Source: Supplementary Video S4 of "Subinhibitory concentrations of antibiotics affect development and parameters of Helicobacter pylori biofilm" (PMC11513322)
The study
The authors expose clinical, multidrug-resistant Helicobacter pylori strains to clarithromycin, metronidazole or levofloxacin in broth, at or below the minimal inhibitory concentration (MIC), and examine the early and later stages of biofilm development.

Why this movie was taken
It is one of four live recordings of strain 2CML (an untreated control and one per antibiotic); this one is with levofloxacin at one quarter of the MIC. A dense suspension (10^9 CFU/mL) in BHI broth + 5% fetal calf serum sits in a well of a 12-well plate at 37°C in microaerophilic conditions. Green is CellTrace CFSE, a non-toxic dye that labels the bacteria. Single panel, inverted fluorescence microscope, one image per minute for 1 h; no clock or scale bar is visible in the frames supplied.

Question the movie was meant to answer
How are the bacteria distributed over the observation field, and does their arrangement or the area they cover change during one hour with this antibiotic?

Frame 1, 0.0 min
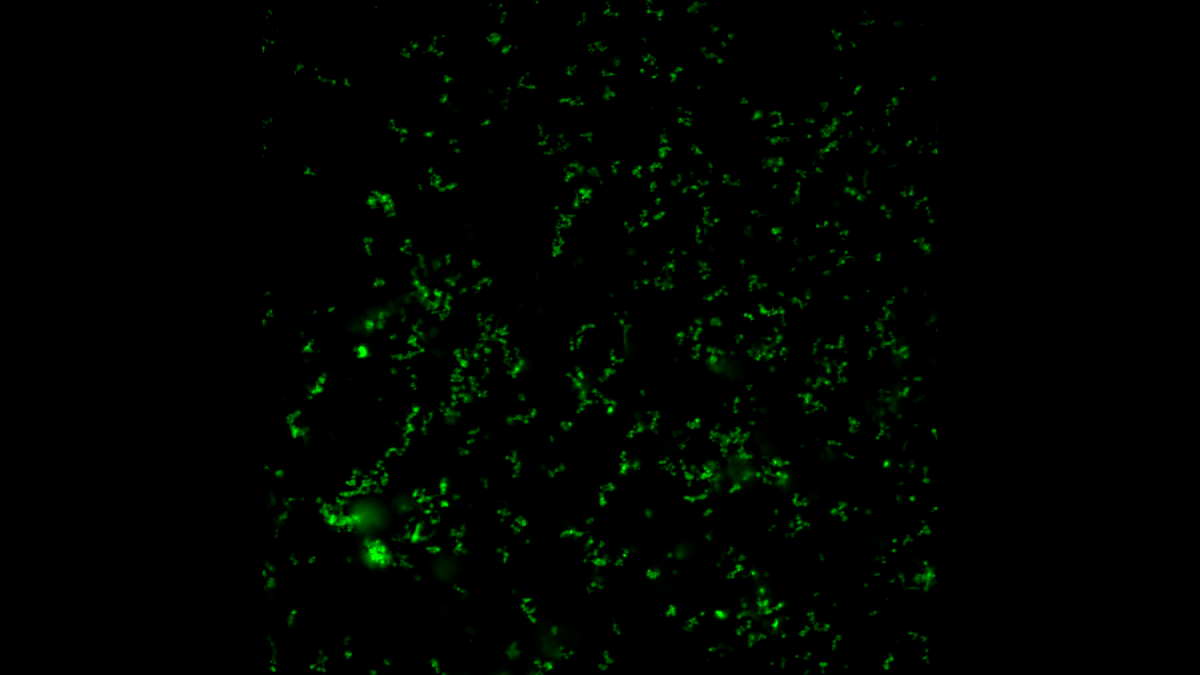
The system is a population of Helicobacter pylori, a flagellated, usually helical, microaerophilic gastric bacterium, at the stage when suspended cells may settle, adhere to plastic and to one another, and start a biofilm. In other work, the mature biofilm contains vesicles, extracellular DNA, polysaccharide and protein, and protein seems to do most of the holding, because proteinase K disperses it and DNase does not (PMC6212823). CFSE reports the bacteria themselves: cell esterases activate it and it binds their proteins, so unstained matrix would be invisible.

Levofloxacin, if this is the treatment shown, targets DNA gyrase. At a quarter of the MIC it should stress DNA replication without stopping growth, and the movie asks whether the bacteria then spread, cluster or disperse. H. pylori typically takes hours to divide, so changes in cover within one hour would mostly reflect settling, movement or aggregation.

At the start, the bacteria cover roughly a tenth of the field and are already unevenly gathered into small clumps and short, branching chains, with few apparent singles and wide bare gaps. Larger loose networks occupy the lower left and lower centre. A few dense aggregates there, some blurred because they probably sit above the focal plane, suggest three-dimensional clusters. This clumping probably predates filming, through cell-cell adhesion or incomplete dispersal, so it cannot yet be credited to the drug, and one frame cannot show whether cells are attached.

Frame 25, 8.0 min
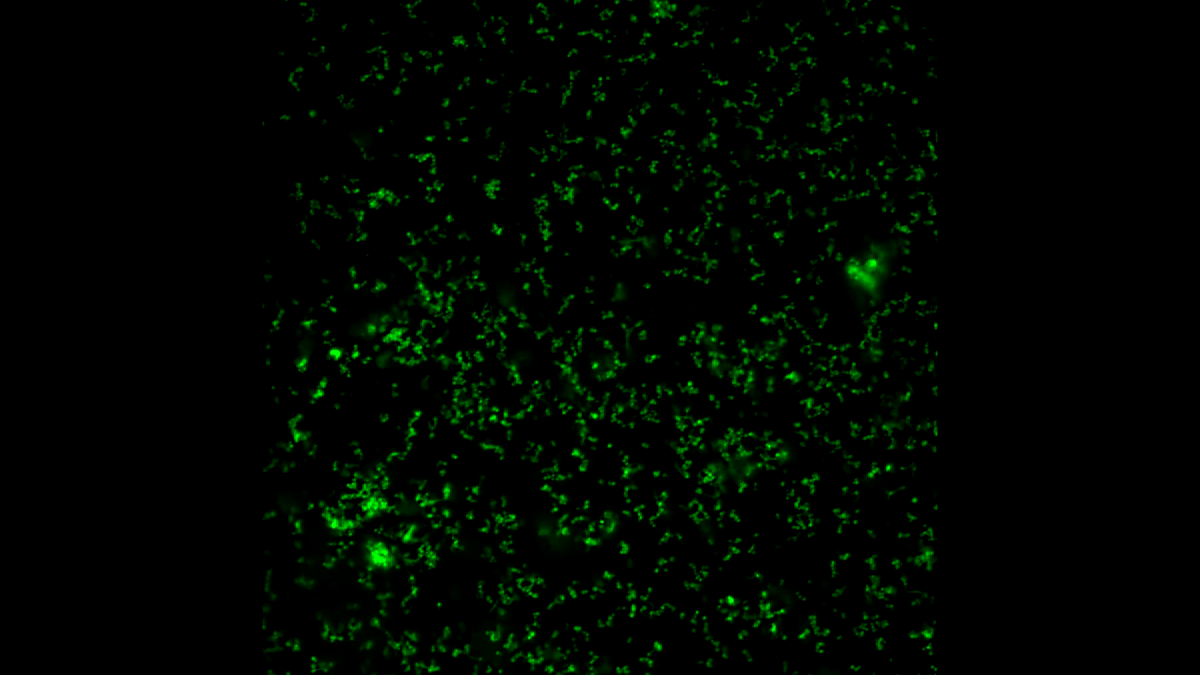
Bacteria are settling out of the suspension onto the well floor, so the area they cover rises from about 9% to 16% of the field, nearly all of it after the third minute, and the bare gaps fill with short chains, small clumps and apparent single cells. H. pylori takes hours to divide, so growth cannot explain this within eight minutes.

Larger aggregates show the descent directly. The blurred cluster in the lower-left network sharpens into a knot of cells within about two minutes, supporting the earlier guess that it lay above the focal plane. Another arrives near the right edge as a diffuse glow at 6 min and then partly resolves.

Landing does not yet mean holding. In any one minute about a third of the small units that can be followed shift, mostly in one shared direction, and many others cannot be found again; a shared direction suggests a slow current in the broth rather than swimming. A bright compact clump above the lower-left aggregates slides the same way and stops at about 4 min, probably when it sticks. The lower-left chain and its dense aggregates keep their shape and place throughout, which suggests early adhesion. Newcomers often arrive already joined, so some cell-cell adhesion probably precedes landing. Settling needs no drug effect, so nothing here can yet be credited to levofloxacin.

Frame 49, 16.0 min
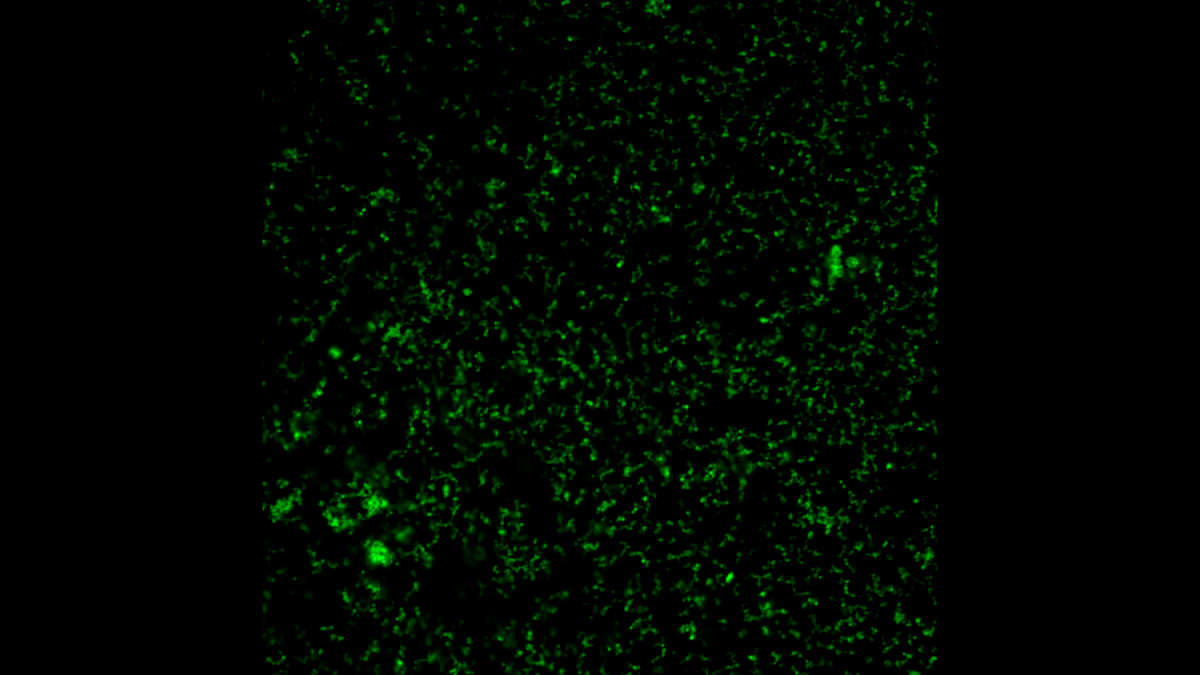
The bacteria keep settling, and the layer on the well floor is now more even. Cover rises only slightly, from about 16% to 18%, yet separate units increase by about a third, because most newcomers are small: apparent singles and very short chains fill the gaps between the older clumps, while the area toward the upper left stays sparser. Smaller units sink more slowly, so their late arrival is expected, although some older chains may also have broken up or drifted.

The bacteria on the floor are becoming less mobile: the share of trackable units that shift in a minute falls from about a third to roughly a fifth, either because more of them stick or because the current fades. The aggregate near the right edge sharpens into a column of cells with a rounded clump beside it, slides in the same direction as the loose units until about 11 min, then holds still. Another glows diffusely at the left edge near 9 min and resolves within about two minutes. The compact clump that slid earlier now stays put, as do the star-shaped central-right cluster and the dense lower-left aggregates, strengthening the case for early adhesion.

Cells look somewhat dimmer, mainly after a drop between 10 and 12 min that also affects the dense aggregates, so a focus or illumination change is at least as likely as bleaching of CFSE, and brightness should not be read as bacterial loss. No levofloxacin effect can be separated from settling.

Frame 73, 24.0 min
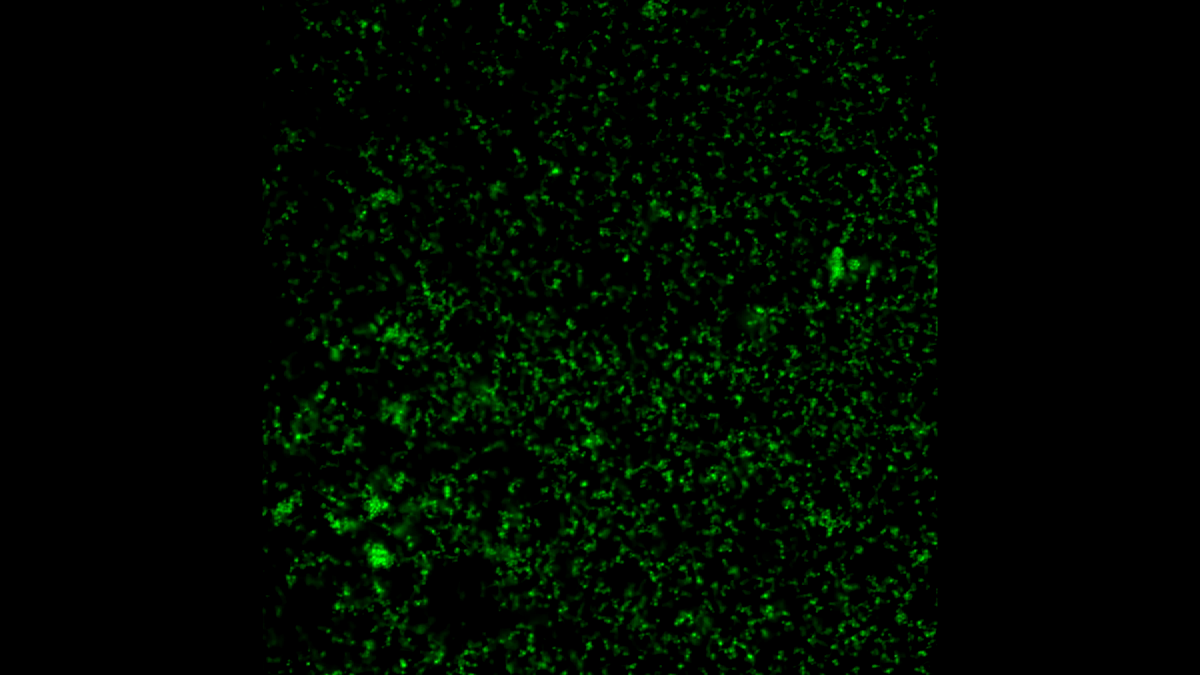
The bacteria are still settling out of suspension, so cover rises from about 18% to 24%, and those already on the floor have largely stopped moving. Of the small units that can be followed, fewer than one in ten now shifts within a minute, and their shared drift has faded. Firmer attachment, crowding by neighbours or calmer broth could each explain this. Small units thicken the layer on the right and lower right, and they begin to fill the sparse upper-left area.

Larger aggregates also keep landing. One appears as a diffuse glow above the lower-left network at 18 min and resolves into a lobed clump by 20 min. Looser ones arrive to its right and below the column-shaped aggregate by about 21 min, and a small bright clump appears near the lower centre by 24 min. Another glow near 17 min shifts toward an existing lacy patch and seems to merge with it, so landing probably builds layers as well as cover.

The dense older aggregates and the column hold their places, consistent with attachment. One bare pocket fills by 24 min, but another below the lower-left network persists, perhaps because local currents or clumping starve it of arrivals. The pattern needs no levofloxacin effect, and without the control none can be inferred.

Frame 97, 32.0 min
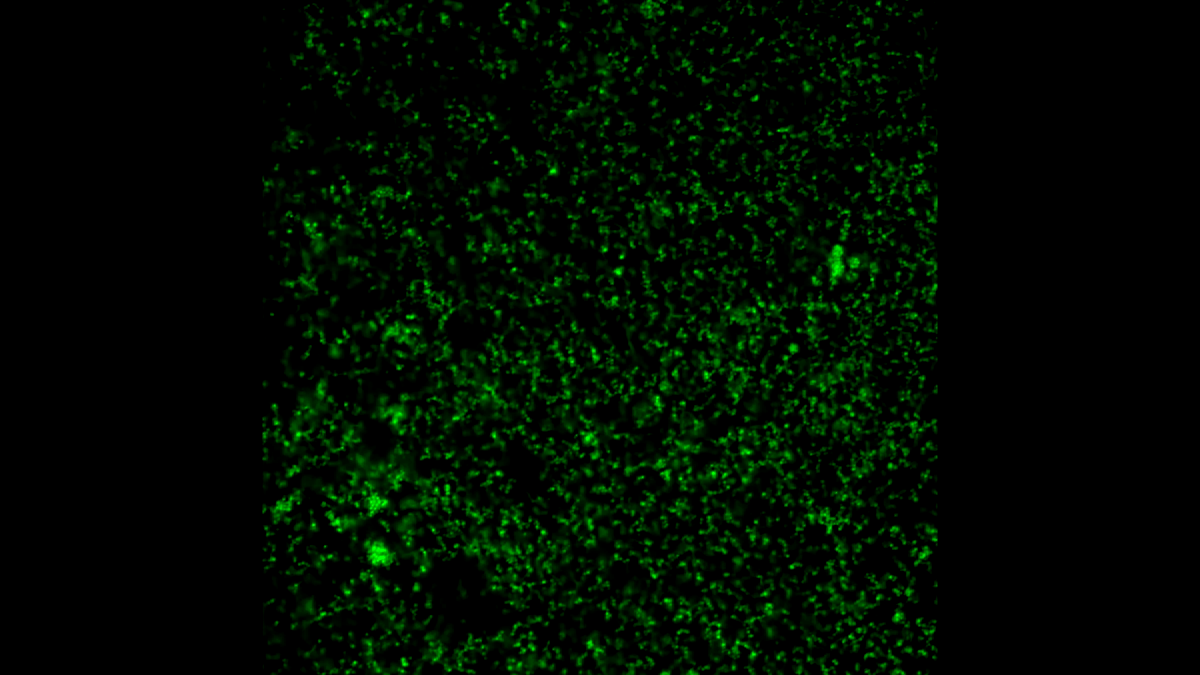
Settling now begins to add depth as well as cover, because new bacteria land on a floor that already holds many cells. Cover rises from about 24% to 31%, with small units thickening the layer on both sides and most in the lower half, and only part of the long gap between the lower-left aggregates and the centre stays open.

A diffuse patch gathers just above the dense lower-left aggregate from about 28 min and broadens by 32 min without sharpening, so these cells probably rest on others above the focal plane. Such haze is still confined to a few places. Another patch appears toward the left margin at 30 min and has begun to resolve into clumps.

The branching chain, the star-shaped cluster and the column on the right hold their places under this rain of cells, and only a few percent of small units now shift within a minute, consistent with adhesion. The pocket below the lower-left network and a rounded one beside the branching chain still resist filling. Random landing of this many units would leave some bare pockets about as large as the one below the network, and landing in clumps would leave larger ones, so nothing in the pockets need be excluding cells. None of this requires levofloxacin.

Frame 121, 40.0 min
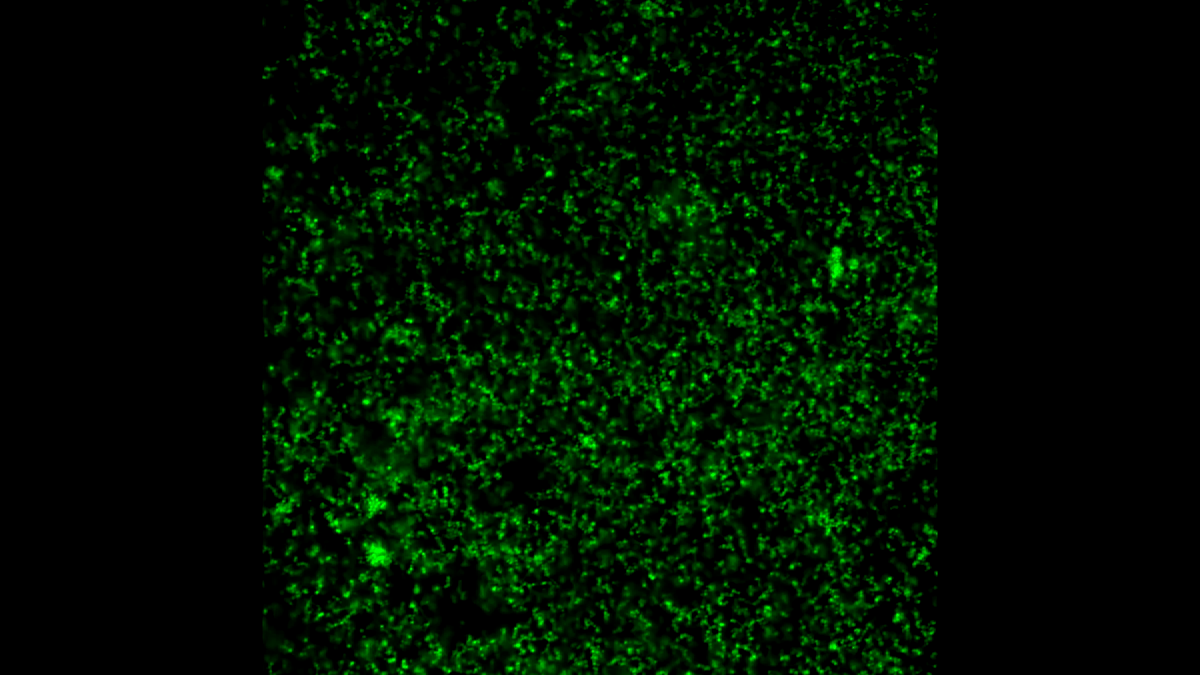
Settling continues with no sign of slowing: cover rises by about ten points, to roughly 41% of the field, the largest gain of any interval so far, and the bacteria now form a nearly continuous mesh of short chains and small clumps across the middle and lower field. Preformed aggregates still rain down: a looser group thickens near the top centre from about 35 min, and a larger one appears above the centre at 39 min, absent a minute earlier, part of it still hazy at 40 min and so probably not yet down. The haze around the dense lower-left aggregates spreads toward the centre, suggesting that more cells are coming to rest on others.

The branching chain, star-shaped cluster and column keep their shapes, and almost none of the small units that can be followed shift within a minute, so adhesion remains likely. The rounded pocket beside the chain shrinks from about 35 min as cells land in it, so chance or slow delivery is enough to explain its delay. The pocket below the lower-left network is only partly invaded, and another toward the lower centre stays open. Levofloxacin, if present, does not visibly prevent this accumulation, but only the control could show whether it alters it.

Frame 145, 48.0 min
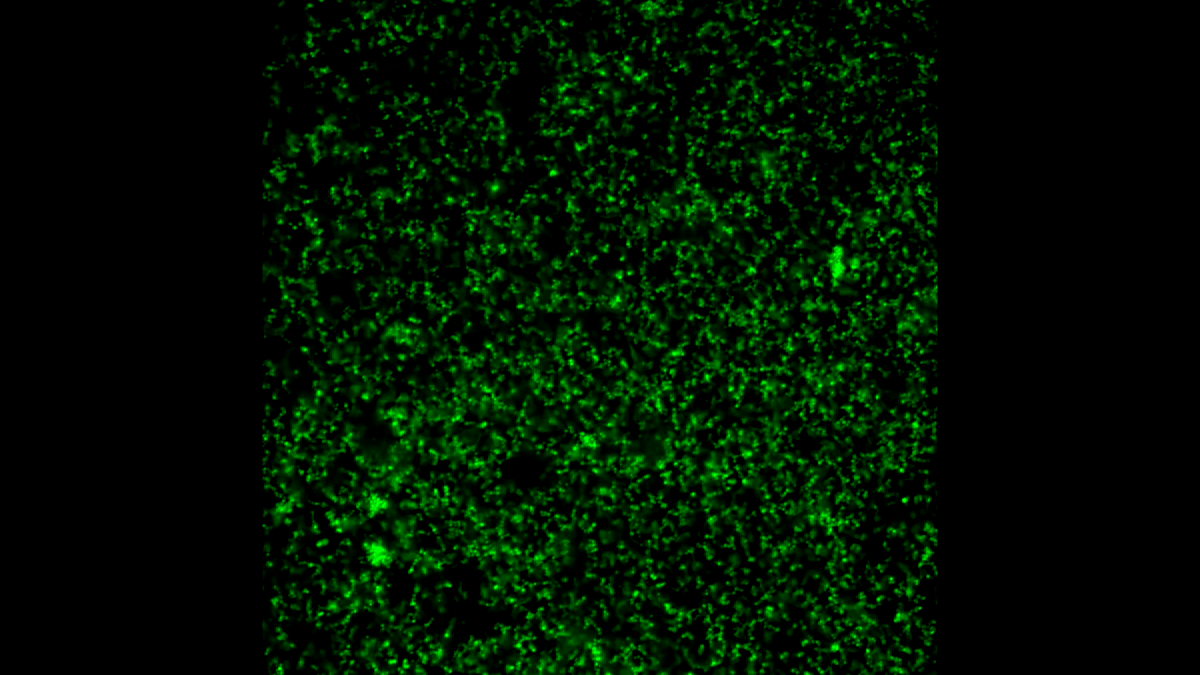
The bacteria are still settling, but arrivals now mostly thicken an existing mesh, so cover grows only by a few points, to about 45%. The hazy aggregate above the centre at 40 min spreads and resolves by about 42 min into a loose, lacy patch, then largely keeps that outline, consistent with part of it not having landed at 40 min. Another glow left of centre near 44 min also breaks into small clumps by 48 min. New glows below the centre, from about 46 min, and in the upper right by 48 min show that the suspension is not exhausted.

About nine in ten small units can be found again at the same spot a minute later, as can the column and dense aggregates, so most cells in the layer are probably held by the surface or by neighbours. Swimming faster than the one-minute sampling could go unseen. Some haze above the lower-left aggregates fades, so stacking there may be partly transient. Several pockets stay open, including a sharply rimmed one left of the lower centre. Only the one near the upper centre is larger than random landing of this many units would usually leave, and landing in clumps could widen it. Nothing suggests dispersal, and a levofloxacin effect remains untestable here.

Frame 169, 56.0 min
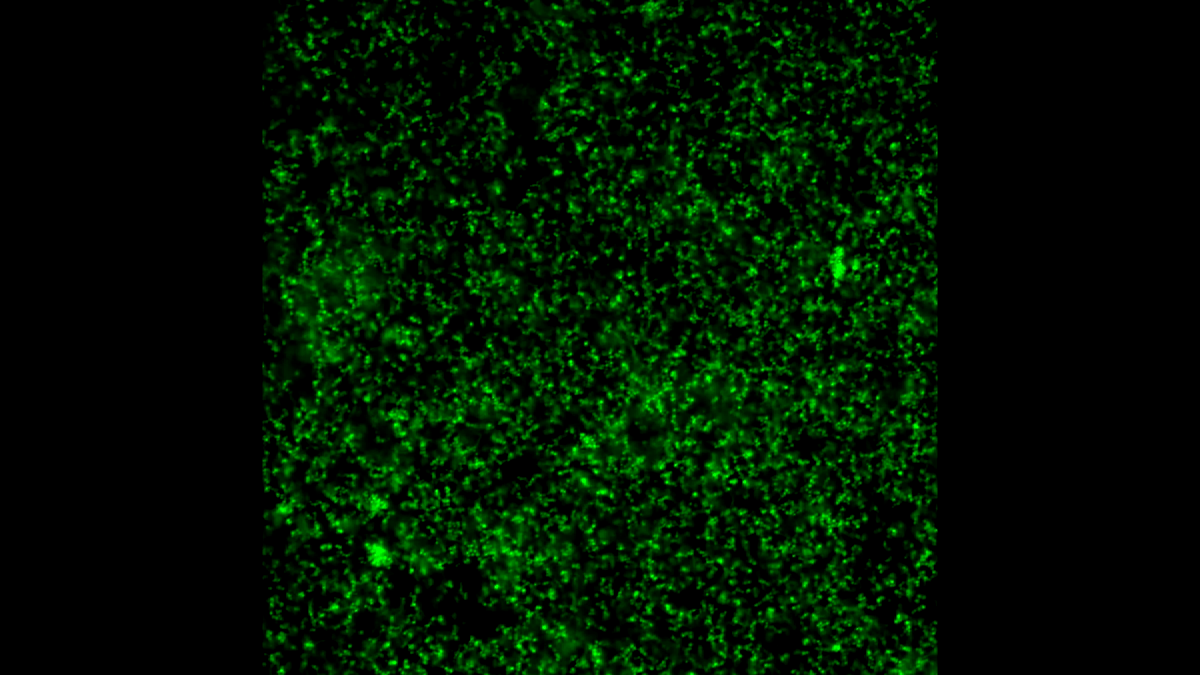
The bacteria are still arriving near the end of the hour, and the largest arrivals are loose flocs rather than single cells. A broad one appears abruptly on the left at 53 min, absent at 52 min. It then extends toward the lower left and partly resolves into a lacy network, with haze remaining, so it probably spreads over the existing mesh as it lands. Neither division nor local assembly could plausibly produce it that fast.

Another broad, loose patch of cells builds just right of the centre between 49 and 51 min, around and above the glow seen earlier below the centre; that glow stays hazy, and a small dark gap shows within it by 54 min. The upper-right glow becomes a loose patch. Cells also thicken the patch right of the lower-left aggregates, and cover reaches about half the field.

Cells narrow the sharply rimmed pocket to a slit, so ordinary arrivals can reach it; only the pocket below the lower-left network and one near the upper centre clearly stay open. The column and dense aggregates remain in place, and no small unit that can be followed shifts measurably within a minute, consistent with adhesion. Cover and probably depth rise without visible dispersal, but no levofloxacin effect can be isolated.

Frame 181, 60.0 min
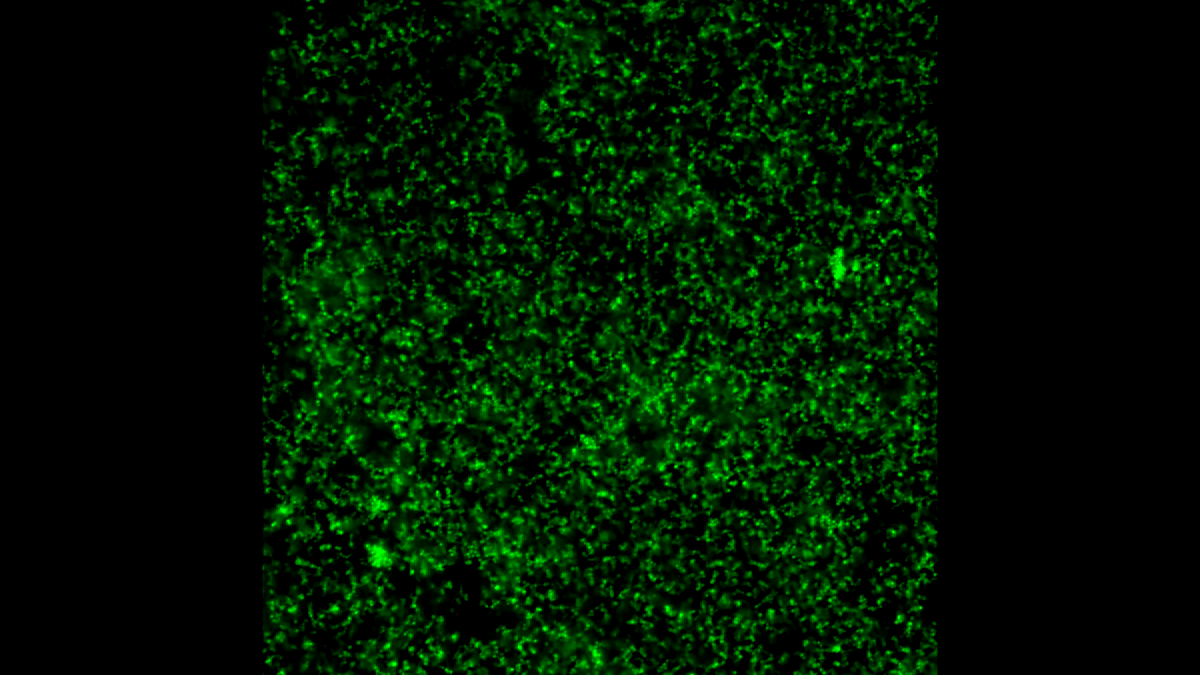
The bacteria are still settling as the hour ends, and cells already on the floor stay put, so the layer is still growing. The slit-like pocket left of the lower centre fills with short chains by about 58 min, as ordinary settling would fill it. A diffuse patch appears near the top centre from about 58 min and broadens by 60 min, probably another floc arriving from suspension. The floc on the left loses some haze and shows more separate clumps, consistent with its cells coming to rest on the mesh.

The pocket below the lower-left network and the upper-central one remain open; they are at the upper edge of what chance would leave, so their cause is unknown. The column and dense aggregates hold their places.

Over the hour, the bacteria go from scattered clumps covering about 9% of the field, many of them drifting, to a nearly continuous, uneven and still mesh covering about 55%, mainly by sedimentation of preformed units and probably adhesion. No general dispersal is visible. This is at most early biofilm formation, since CFSE cannot show matrix, and any levofloxacin effect on cover or clumping needs the untreated control.

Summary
*H. pylori* cells, already partly joined into chains and clumps, sink from a dense suspension onto the well floor, where contact with the surface and neighbours probably comes to hold them. At 0 min they form scattered chains, clumps and a few dense aggregates over about 9% of the field, and about a third of the loose units that can be followed shift each minute, mostly in one shared direction, as a slow current would carry them. By 16 min many smaller units cover the floor more evenly, and few of the original chains can be matched. Dense lower-left aggregates persist, and a column-shaped aggregate on the right, which landed and slid until about 11 min, then stays put. Movement fades: fewer than one in ten units shift per minute by 24 min, and almost none from 36 min. From about 32 min new cells add depth as well as cover. By 48 min the bacteria form a nearly continuous mesh, and loose flocs still land at 53 and 58 min. Sedimentation explains the speed; division, which takes hours, does not. Settling and contact can begin a biofilm, but CFSE labels cells, not matrix, so the movie shows accumulation and probable adhesion, not a mature biofilm.

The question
The movie answers the descriptive question clearly and, even beside the other recordings, the antibiotic question only weakly, so overall partly. The bacteria are unevenly distributed throughout, though less so with time, and the area they cover rises about sixfold: roughly 9% at 0 min, 18% at 16 min, 31% at 32 min, 45% at 48 min and 55% at 60 min, with dense foci and a few open pockets. The gain is fastest between 32 and 40 min and smaller later, when arrivals increasingly land on other cells. No general dispersal is visible. Haze from cells above focus makes the figures approximate. All three companion recordings, one of which should be the untreated control, also fill in and become still, going from about 36% to 72%, 13% to 63% and 12% to 70% by the same measure. Accumulation is therefore not specific to this treatment. This well ends with the lowest cover, but the wells start at different densities, its gain is not the smallest, there is one recording per treatment, and their labels are unconfirmed, so no levofloxacin effect can be claimed.

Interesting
First, loose units move early and then stop. About 13% of those present at 0 min can be matched at 16 min beyond chance, against about 35% of units in dense clumps, and by the end none that can be followed shifts measurably in a minute. Firmer adhesion, crowding or a dying current could each still them. The change is clear but its cause is not; a stage shift is unlikely, given the fixed aggregates. Faster imaging, tracer beads and a gentle wash at successive times would separate these.

Second, the pocket below the lower-left network remains largely open from 16 to 60 min while its surroundings fill. Random landing leaves gaps nearly this large, so chance with clumped arrival may suffice. Unstained matrix, a surface defect or local flow could also exclude cells, but my confidence in that is low. Brightfield, matrix stains and repeat wells would help.

Third, whole flocs land late, including a broad one at 53 min. Cells may aggregate in suspension and seed the layer as preformed groups. I am fairly sure of the arrivals, not of where they formed. In other work, *H. pylori* aggregation needs surface proteins, including AlpA and AlpB, and DNase has no effect (PMC13393416). Imaging the suspension over time, with and without drug or proteinase K, would test whether proteins join these flocs too.

